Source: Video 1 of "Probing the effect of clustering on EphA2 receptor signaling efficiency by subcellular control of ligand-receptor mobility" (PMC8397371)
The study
The authors build micropatterned glass substrates that present the ligand ephrinA1 to living cells in mobile or immobile form, and test how ligand mobility affects signalling by its receptor, EphA2.

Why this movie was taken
It is part of the first description of the substrate, apparently the simpler version with mobile ephrinA1 only. A live MDA-MB-231 human breast cancer cell, which expresses a high level of EphA2, has been seeded on it. Left: bright field. Right: fluorescence of Alexa 680-labelled ephrinA1 in greyscale; the ligand is on the substrate, and the cell's EphA2 is not labelled. The round spots are micron-scale corrals of supported lipid membrane in which ephrinA1 is free to diffuse. The dark area between them is polymer carrying RGD peptide, which integrins can bind. The printed clock runs from 01:30 to 52:30, read here as minutes:seconds. No scale bar is shown.

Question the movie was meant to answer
As a cell meets this substrate, what happens to its shape, and what, if anything, happens to the ephrinA1 in the corrals with and without cell contact?

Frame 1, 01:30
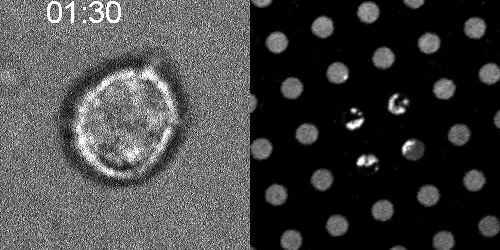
A live MDA-MB-231 breast cancer cell is meeting a surface that offers it two separate cues. Its integrins can grip the RGD polymer between the corrals, while its abundant EphA2 can bind ephrinA1 on the fluid membrane within them. EphA2 is a receptor tyrosine kinase that normally meets its ligand on a neighbouring cell. Binding drives receptors into clusters, which promotes their phosphorylation, and in many cells activated EphA2 opposes spreading through Rho-driven actomyosin contraction. Because only ephrinA1 is labelled, receptor assembly has to be inferred from how the ligand is rearranged. Each corral confines its own ligand pool, and corrals beyond the cell serve as controls.

The cell is still round, with one small protrusion at its margin, so it has barely begun to spread. Its EphA2 has nevertheless already engaged: in the four corrals beneath it, ephrinA1 is gathered into bright patches beside depleted membrane, whereas untouched corrals remain even. One of the four keeps a broad dim area, suggesting less complete capture. Several patches lie toward the cell's centre, and a corral at its edge has a single bright spot on the side facing the cell. Inward transport by actin could explain this bias, but so could where contact first formed.

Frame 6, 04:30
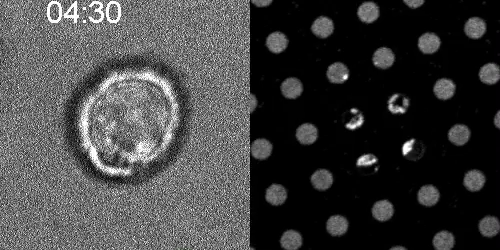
EphA2 is still pulling ephrinA1 out of the mobile pool. In the corral that had kept a broad dim area, the free ligand drains over these three minutes while the patch facing the cell's centre brightens. This looks like a diffusion trap: ligand wanders across the fluid membrane until receptor holds it. Lipid-anchored proteins typically cross micron-scale membranes in seconds, so the minutes-long drain is probably limited by contact growth or receptor supply rather than ligand diffusion.

The other captured patches remodel too, merging into a band in one corral and shifting in another, so the assemblies remain movable. The bright spot in the edge corral grows, still on its cell-facing side. Wider contact or inward actin transport could produce this bias. Untouched corrals stay even.

The cell has not spread: its small protrusion is gone, and a rounded lobe now bulges from the opposite margin, perhaps a bleb driven by cortical contraction. Ligand capture is therefore running ahead of spreading.

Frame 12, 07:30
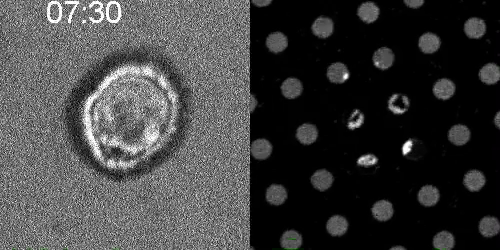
EphA2 and its captured ephrinA1 have moved from gathering to compaction. In one corral, scattered fragments are swept into one dense patch nearer the cell's centre, and in another the ligand packs further against the centre-facing rim as the rest of the corral empties. Ligand already out of the free pool is still being displaced, so trapping at first contact no longer explains the bias well. Retrograde actin flow or contraction pulling on EphA2 probably drags the complexes inward until the corral wall stops them, though a shifting contact could contribute. A third corral gathers its pieces into a still-split oblique patch and the fourth keeps a hollow ring, so transport is uneven.

At the cell's edge, the existing spot persists and a faint one becomes clearer on the cell-facing side of a neighbouring corral, suggesting a small new contact. Corrals farther away stay even.

The cell has still not spread; its outline shrinks by about 6% in these three minutes, which fits cortical contraction, though focus could contribute. The lobe remains, with a distinct inner boundary now separating it from the cell body, as expected if membrane had lifted off the cortex in a bleb.

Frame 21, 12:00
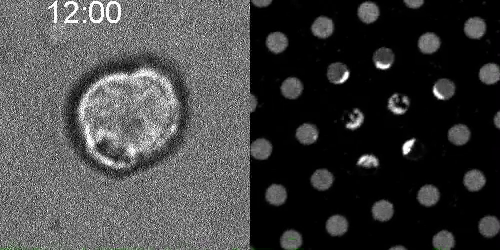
The cell is now widening its grip on the surface. Three corrals around one side of its margin have EphA2-captured ephrinA1 packed into bright crescents along their cell-facing rims. Two had only a spot before and the third was even. The crescents appear mostly between 09:00 and 10:30, so contact advanced on several fronts almost together. The cell's outline area does not grow, and the crescents form beneath its existing dark margin, which already overhung the near rims of two of these corrals. A rounded cell touches less surface than it shadows, so its underside is probably settling down outward and zipping on, with integrins on RGD supporting it; a thin lamella need not have run ahead.

The rest of each newly touched corral dims to about 60 to 70% while distant corrals stay even. Ligand is therefore being drained from membrane beyond the crescent, which supports the diffusion trap. These crescents alone cannot separate inward pulling from contact reaching only the near rim.

Under the cell, one patch flattens into a half-moon against its centre-facing wall, consistent with continued inward force, while two others remain fragmented. The lobe has lasted over seven minutes, longer than most blebs, so that reading is weaker.

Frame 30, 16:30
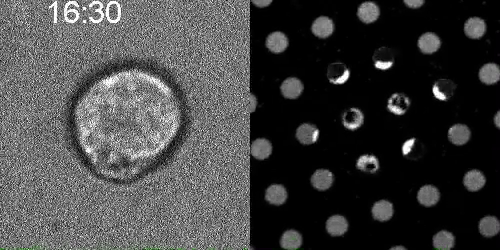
The cell's EphA2 is now nearly exhausting the free ephrinA1 in the three recently contacted edge corrals. Their cell-facing crescents thicken as the rest of each corral darkens to about a sixth of its starting level, most clearly after 13:30. A fourth edge corral, which had only a faint spot, gains a crescent by 16:30, and this too lies on its cell-facing side. Contact is therefore still advancing around the margin, while distant corrals stay even.

Beneath the cell, assemblies do not simply keep moving inward. The flattened half-moon reopens into a ring around a dark hole, with ligand back in membrane that had been emptied, and another fragmented patch becomes a hollow ring. This weakens the earlier idea of steady inward force there. The total ligand in each of these corrals stays within about 5% of its earlier level when scaled to distant corrals, so the complexes are being rearranged, probably by local actin protrusions pushing them aside. Substantial uptake would have lowered the total, as it does where cells internalise another ligand from corrals (PMC12563039).

The cell body becomes smoother and slightly wider but remains rounded. The lobe's inner boundary breaks up as it merges with the body, perhaps as its cortex is rebuilt.

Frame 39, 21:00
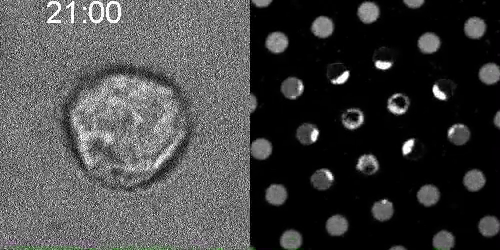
The cell's contact is now spreading around most of its margin, and its EphA2 is beginning to draw ligand from the next corrals out. Four previously even corrals gain captured ephrinA1, each on its cell-facing side: two show faint spots by 18:00, a third by 19:30, and the last has a tiny one at 21:00. The older three brighten as the rest of their membrane dims, repeating the earlier diffusion-trap sequence. Overlaid on the bright field, these spots lie up to about two-thirds of a corral's width beyond the visible body, which is the first good sign of a thin lamella reaching past it.

The cell body widens by about a tenth and turns angular, with straight sides, as if its cortex were under tension between discrete, probably integrin-based, anchors on RGD. One side does not advance. EphA2 engagement has therefore not stopped spreading so far.

The three drained edge corrals keep their crescents almost unchanged, so their ligand supply is probably close to exhausted. Under the cell, the assemblies remain hollow rings and one opens a cleaner central hole. Their total ligand barely changes, so local actin pushing outward explains this better than uptake.

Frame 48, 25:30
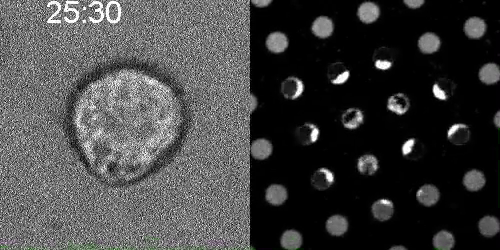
The cell keeps spreading while its EphA2 captures ligand around the periphery. The body is about 8% wider by 24:00 and keeps its straight sides, consistent with tension between anchors; its shape at 25:30 is unknown, because the bright field shown then repeats the 18:00 picture. The three outer corrals that held older spots now carry broad crescents on their cell-facing sides, with free ligand down to about 30% or less. Two drain steadily from 21:00, while the third holds near 75% until 22:30 and then falls to 30% in three minutes. Since each corral has its own ligand pool, this points to local contact growth or receptor delivery setting the pace. The corral with a tiny spot develops a crescent, and a neighbour gains a faint cell-facing spot by 24:00, so contact is still reaching new corrals while distant ones stay even.

The body's margin has caught up with two of the crescents by 24:00, whereas others still lie beyond it, as expected if a thin lamella leads and the body follows.

Beneath the cell, the rings break into irregular patches without net loss of ligand, consistent with actin remodelling.

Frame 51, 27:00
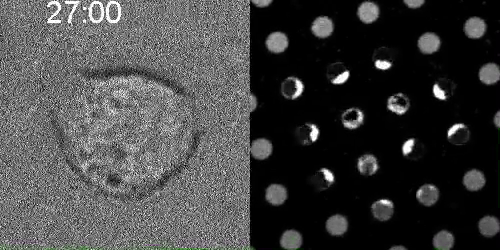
The cell body is wider at 27:00, but by about 8% in width and 15% in area since 24:00, the last reliable view of its shape, so this continues the earlier spreading and is not a sudden leap. It gains ground on the sides and toward one end, while the opposite margin gains nothing. Its thick dark rim thins and fades in places, as expected if a domed cell flattens, though a focus shift could add to this. The body's margin now reaches several corrals whose cell-facing crescents formed earlier, some of them beyond it at the time, supporting the idea that a thin lamella got there first. The body probably follows as integrins hold RGD.

EphA2 completes most of its capture in one peripheral corral, where free ligand falls from about 28 to 18% as ephrinA1 packs into a denser cell-facing patch. Most other crescents barely change, so ligand rearrangement does not simply track the visible outline. Under the cell, one assembly opens again into a clearer ring, so the breakup there is not steady loss. Distant corrals stay even.

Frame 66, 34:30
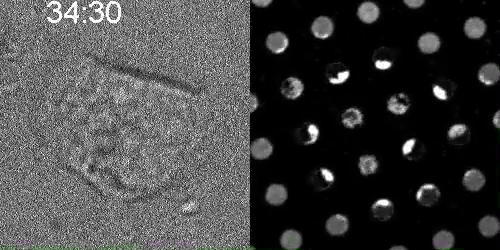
The cell is flattening and extending a thin lamella further, so EphA2 engagement has still not stopped spreading. Most of its dark rim fades, as expected when a domed cell thins, though focus may add to this. One margin turns from convex to a straight, persistent edge. Its middle stays in place while its ends advance, one of them by about three-quarters of a corral's width, so the edge straightens by growing out at its corners and not by being pulled in. Contractile actin strung between RGD-bound adhesions at those corners probably keeps it straight.

The lamella's probable reach appears in the ligand: EphA2 gathers a cell-facing spot in a previously even outer corral by 30:00, then fainter ones in several others. Two partly captured corrals drain in step as their crescents brighten, repeating the diffusion trap.

Captured ephrinA1 can also spread out again. One peripheral crescent breaks into patches across its corral by 30:00, and another loosens from 33:00, whereas crescents along the straight edge stay compact. Both loosened assemblies lie where the rim has faded, so advancing actin beneath the lamella may be pushing complexes outward, much as suggested for the rings under the cell, which become more fragmented. Locally weaker inward pull or ligand release could also explain it.

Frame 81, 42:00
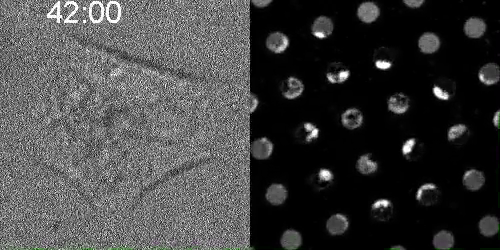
The cell now forms a broad polygon and is still spreading along its first straight edge. That edge lengthens and moves outward by about half a corral's width along its middle, farther at one end. Two more straight edges become clear by 39:00. One of them then draws slightly inward, gently concave by 40:30 to 42:00, as expected if contractile actin arcs span RGD-bound adhesions at the corners. Protrusion and contraction are thus acting at different edges of the same cell, and EphA2 engagement still has not reversed spreading. The round body shown at 37:30 repeats the 27:00 bright-field picture, so the cell did not round up then.

Near one end of the lengthening edge, EphA2 gathers ephrinA1 into a growing cell-facing crescent as the rest of that outer corral dims, repeating the diffusion trap. Deeper under the spreading cell, several older crescents split into patches, while one at the straight margin stays compact. That fits local actin remodelling once the lamella covers a corral, though ligand release remains possible. Distant corrals stay even.

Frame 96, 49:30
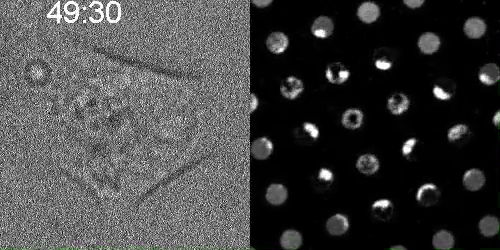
The cell keeps spreading on one side of its polygon while its EphA2-ephrinA1 assemblies are remodelled beneath it. Between 42:00 and 48:00 the longest edge advances outward by another third to half of a corral's width, while a second edge stays gently concave and roughly in place, as expected for a tensed margin held at its corners. The bright field shown at 49:30 repeats the 39:00 picture, so the shape at that moment is unknown.

Near the cell's centre, captured ligand spreads around the corral walls: one assembly clears a sharp central hole, another opens into a ring, and a third goes from a lopsided patch to a mottled, nearly full disc by 48:00. Total ligand in these corrals stays level relative to distant ones, so local actin protrusion pushing complexes outward fits better than uptake. Assemblies nearer the margin behave differently, with one multi-lobed patch compacting into a band on its centre-facing side, as inward flow or contraction would produce.

EphA2 also gathers more ligand in outer corrals near both ends of the advancing edge, where cell-facing patches broaden. In another, beyond one corner, the crescent disperses after 45:00 into mottled patches, through newly advanced lamella or partial release. Distant corrals stay even.

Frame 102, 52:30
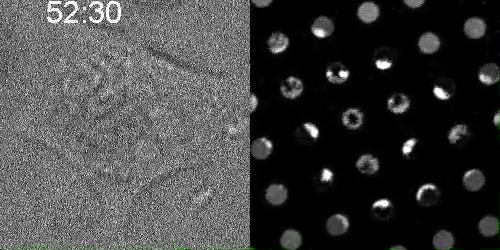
The cell is still advancing along its longest edge, which has moved outward by about a fifth of a corral's width since 48:00, continuing its earlier spread. The edge's other end fades, so its full extent is unclear. The concave edge keeps its gentle inward curve, as expected if contractile actin pulls between RGD-bound adhesions. The polygon was therefore not a final shape, and EphA2 engagement has still not collapsed the cell.

Beyond each end of the advancing edge, EphA2 holds broad cell-facing patches of ephrinA1 that change little in these three minutes, so contact with those corrals has probably slowed even as the edge moves.

Near the cell's centre, one assembly clears further into an off-centre ring, its neighbour remains a ring, and a mottled disc thins toward its middle, while a peripheral band breaks up and dims. The central corrals keep their total ligand, so actin remodelling is the likelier cause there; in the peripheral band, some release or uptake cannot be excluded. The farthest corrals have stayed even throughout, so the rearrangement depends on cell contact.

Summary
The cell meets two separate cues: RGD polymer that its integrins can grip, and fluid membrane islands where its EphA2 binds mobile ephrinA1. By 01:30 the cell is still round, yet EphA2 has already gathered ligand into patches in the four corrals beneath it. Until about 07:30 some of these patches compact toward the cell's centre while the cell's outline shrinks by about a tenth. From 09:00 contact reaches surrounding corrals in steps. In each, ligand collects on the cell-facing side while the remaining membrane dims, as expected if mobile ephrinA1 diffuses into a receptor trap. Inward actin flow probably helps compact the assemblies.

The cell spreads gradually from about 16:30, turns angular by 21:00, and flattens from about 24:00. By 34:30 it has a straight edge, and by 42:00 a broad polygon, probably tensed between adhesions, with one edge gently concave while the longest keeps advancing to the end. The round or shortened outlines shown at 25:30, 37:30 and 49:30 are repeats of the 18:00, 27:00 and 39:00 bright-field pictures; the ligand images at those times are new. Assemblies nearer the centre increasingly open into rings or mottled discs, while several peripheral ones stay compact.

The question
The cell changes from round to a broad, flattened polygon without a visible collapse. Contacted corrals lose their even ephrinA1, which becomes concentrated in patches, cell-facing crescents or rings, while the farthest corrals stay even to the end. The movie answers the ligand part clearly: 01:30 shows both states side by side, 12:00 and 25:30 show contact spreading outward, and 52:30 still has even distant corrals. It answers the shape part fairly well (01:30, 24:00, 34:30, 52:30), but faint edges, focus and the three repeated pictures make spread area uncertain. First contact precedes the movie. One cell, without immobile ligand or a signalling readout, cannot show how mobility affects EphA2 activation.

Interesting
1. Captured ligand does not only move inward. Central assemblies reopen into rings from about 16:30, and some peripheral crescents later disperse, while one at the straight edge stays compact. Total ligand in the unsaturated central corrals stays within about 5% of its starting level relative to distant corrals, so this is rearrangement with little net uptake. Local actin protrusion may do the pushing. The pattern and conservation are clear, the cause uncertain. Test: image F-actin and EphA2 with ligand, inhibiting Arp2/3 and myosin II separately.

2. Ligand capture may reveal contact before bright field does. The first crescents (09:00 to 10:30) form beneath the existing margin without any widening, so the overhanging cell is probably settling onto corrals it already shadowed. From 19:30 to 24:00, spots appear up to about two-thirds of a corral's width beyond the visible body, which then catches up with several of them, as a thin lamella would produce. Moderately sure. Test: membrane label with TIRF or interference reflection.

3. The cell keeps spreading through 50 minutes of EphA2 engagement, although soluble dimeric ephrinA1 makes many EphA2-expressing cancer cells round up and retract (PMC5739775). RGD adhesion may outweigh repulsion, or EphA2 may be weakly active. Spreading is clear, the explanation is a guess. Test: vary RGD and ephrinA1 densities while measuring phospho-EphA2 and RhoA, with ligand-free corrals as controls.

